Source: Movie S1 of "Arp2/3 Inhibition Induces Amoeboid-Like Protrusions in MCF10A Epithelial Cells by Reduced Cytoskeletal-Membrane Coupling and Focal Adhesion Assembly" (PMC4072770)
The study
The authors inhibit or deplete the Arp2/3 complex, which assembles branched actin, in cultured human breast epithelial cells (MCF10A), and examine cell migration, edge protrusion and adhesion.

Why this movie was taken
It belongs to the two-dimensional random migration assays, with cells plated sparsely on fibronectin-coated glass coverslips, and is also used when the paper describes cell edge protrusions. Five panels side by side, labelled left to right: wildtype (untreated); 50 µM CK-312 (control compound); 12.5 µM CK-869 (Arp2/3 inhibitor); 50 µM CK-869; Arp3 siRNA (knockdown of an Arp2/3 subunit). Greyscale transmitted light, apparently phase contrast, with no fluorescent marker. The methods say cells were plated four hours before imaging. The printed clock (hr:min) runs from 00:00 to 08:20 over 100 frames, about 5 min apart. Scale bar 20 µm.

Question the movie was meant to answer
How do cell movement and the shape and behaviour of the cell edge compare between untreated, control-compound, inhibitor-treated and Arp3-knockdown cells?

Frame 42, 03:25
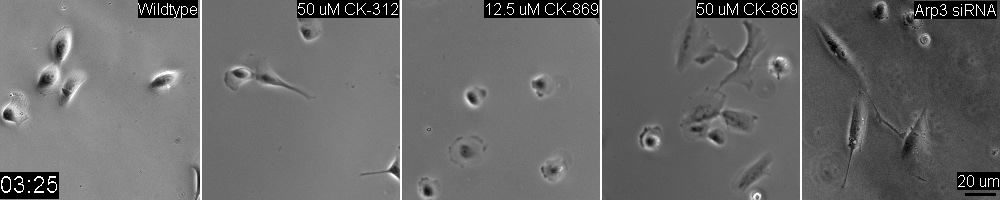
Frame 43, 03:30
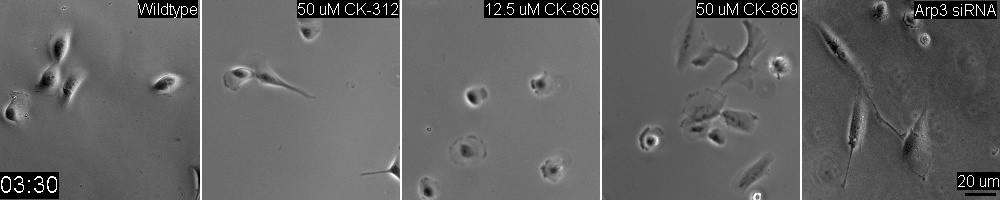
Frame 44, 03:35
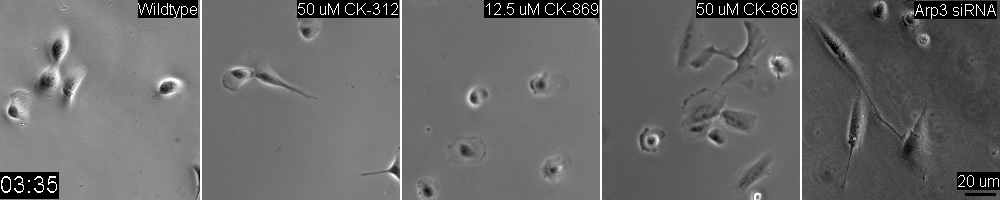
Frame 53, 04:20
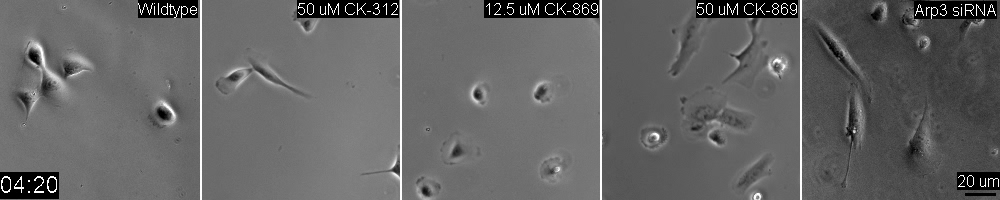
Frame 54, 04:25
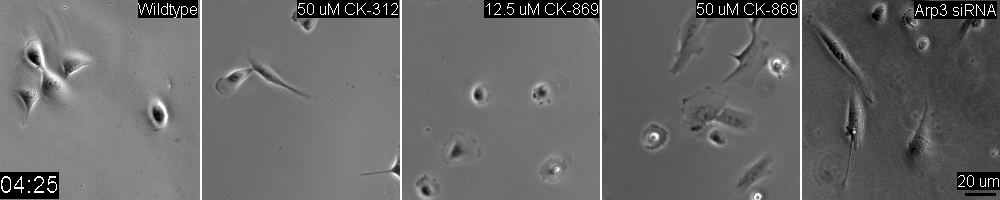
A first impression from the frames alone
One inhibited cell repeatedly spreads and collapses over a nearly fixed, phase-bright body, and its skirt reappears on different sides. Seen: this cell rounds up by about 03:10, regrows a skirt, and for the next five hours loses and regrows it (collapses near 07:15 and 08:00, refilling within 5-10 min). The skirt notches, refills, and after 08:00 returns on the opposite side without useful travel. Established: rounded or microtubule-depleted cells can show contractile cortical oscillations or circulating protrusions, and CK-869 is reported to affect microtubules. Inference: this may be an excitable protrusion-contraction cycle that lacks a stable polarity axis, rather than simply a weak lamellipodium. That would be a different defect from slow protrusion.

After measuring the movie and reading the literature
Collapsing cell edge is really a rotating wave
In one of six drug-treated cells tested, what looked like repeated collapse was one protruding patch running round a nearly stationary cell body about every 45 minutes for at least three turns, a long example of the edge wave that the authors already describe as an unstable lamellipodium.

First, the limits. Of six CK-869-treated cells put through the angle test, only this one rotates significantly over its window; a second does so in a window chosen afterwards, a third only by eye, and three do not show it reliably. Only two control-compound cells were tested. Nothing here tests cause or mechanism.

The cell rounds, keeps a phase-bright body nearly in place and carries a thin dark-rimmed skirt. The skirt is smallest at 06:35, 07:15 and 07:55 and refills. Read as stills, that is repeated collapse, though the pulsing is clear only late: area is steady in frames 42-65. Plotted as angle against time, the skirt is one sector travelling round the cell. From frame 58 to 100 it makes about 4.5 clockwise turns, 40 of 42 steps in one sense, at 45 minutes per turn. Two large steps fall where the skirt is nearly symmetric or very small, so direction there is inferred; without them 3.7 turns remain, and 3.2 in the two clean late stretches. Outline reach, measured separately, gave only 2.5 turns and was not significant by shuffling. Area pulses at about 40 minutes, near but not equal to the lap time.

In Movie S4 the authors' own unstable-lamellipodium cell turns the other way for 1.4 turns at 46 minutes per turn, then stalls; its whole clip is not significant. In Movie S5 a cell with CK-869 plus formin inhibitor circles by eye, but the tracker found no net rotation; a cell with formin inhibitor alone shows similar sweeps. So the behaviour cannot be called specific to Arp2/3 loss.

The paper already reports the kind of event: a dark band that moves as a wave along the perimeter, in about 20% of wildtype cells and more often with CK-869, counted again with formin and myosin drugs. What remains is modest: consecutive laps in one cell, their period and the area pulse. Circling lamellipodia are known elsewhere through a modelling paper citing a PAK3-depleted Drosophila cell; that original could not be opened.

The excitable-cycle idea fits but is untested; mechanics, poor adhesion or a microtubule effect of CK-869 remain possible. 'No stable polarity axis' should be restated as one front that turns. The next test is a perimeter kymograph over many cells in CK-869, CK-666, Arp3 knockdown, CK-312 and low-dose nocodazole, counting how many rotate and for how long.

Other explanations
1) Whole-edge spread-and-collapse oscillation: against, diagonal stripes and one-way phase; for, area does pulse and the direction at frame 79-80 is inferred. About 6%. 2) Random edge changes: against, 40 of 42 steps one way; for, shuffle p is only 0.017 and outline reach in the second pipeline is not significant by shuffling. About 2%. 3) Imaging artefact or rotating stage: against, neighbours and background stay still and the S4 cell turns the other way. Under 1%. 4) Dying or detaching cell: the body stays rounded and bright and skirt minima deepen late, which fits poor adhesion; the skirt still regrows in the last frames. No viability marker. Contributor about 15-20%. 5) CK-869 effect on microtubules: reported off-target, untested here. Unstable lamellipodia also occur in wildtype and CK-312 cells and are counted in Arp3 siRNA cells (about 33%, read off Fig 6B), but no siRNA cell was tested for rotation by me. Contributor about 30%. 6) Mitotic rounding: no division in over 5 h; unlikely.

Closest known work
Nearest: PMC4072770 (source, opened): same movie, perimeter wave named, shown and counted. Left as new: at least three consecutive laps in one cell, about 45 min each, with area pulsing at about 40 min. PMC3914813 (opened): model of transient lamellipodia; cites lateral waves round spreading cells (Doebereiner 2006) and a lamellipodium circling a round Drosophila cell after PAK3 depletion (Asano 2009); same geometry, other cells and cause. PMC2714956 (Asano 2009): tried, not available, so its period is unknown to me. PMC7929972 (passages opened): GTPase/actin models with spiral waves; theory. PMC7380942 (passages opened): abstract reports periodic Rho/Rac waves in migrating cells; no circling found in passages returned. PMC8478917 (passages opened): NHSL1 and lamellipodium stability; no circling found. PMC11316031 (passages opened): cites microtubule inhibition by CK-869. PMC6413885 (abstract only): cortical waves organise protrusions.

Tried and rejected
Outline reach as the readout (upset by body-centre errors). Automatic tracking in S5 and the small 12.5 uM cells follows the dark nucleus or halo, so those flat results are neither support nor proof of absence. Two near-static controls have nominal shuffle p below 0.05 (S4 stable dark 0.036, 12.5 uM mid cell 0.049) with under 0.2 turn net, so shuffle p alone is not a rotation test. Frames 37-57: direction not established. An S2 crop showed no usable isolated CK-869 cell. Needed but not run: 10-20 s imaging, CK-666, Arp3 siRNA rotors, nocodazole, washout, markers; none is in these data. Ten searches found no timed multi-lap rotation under Arp2/3 inhibition.

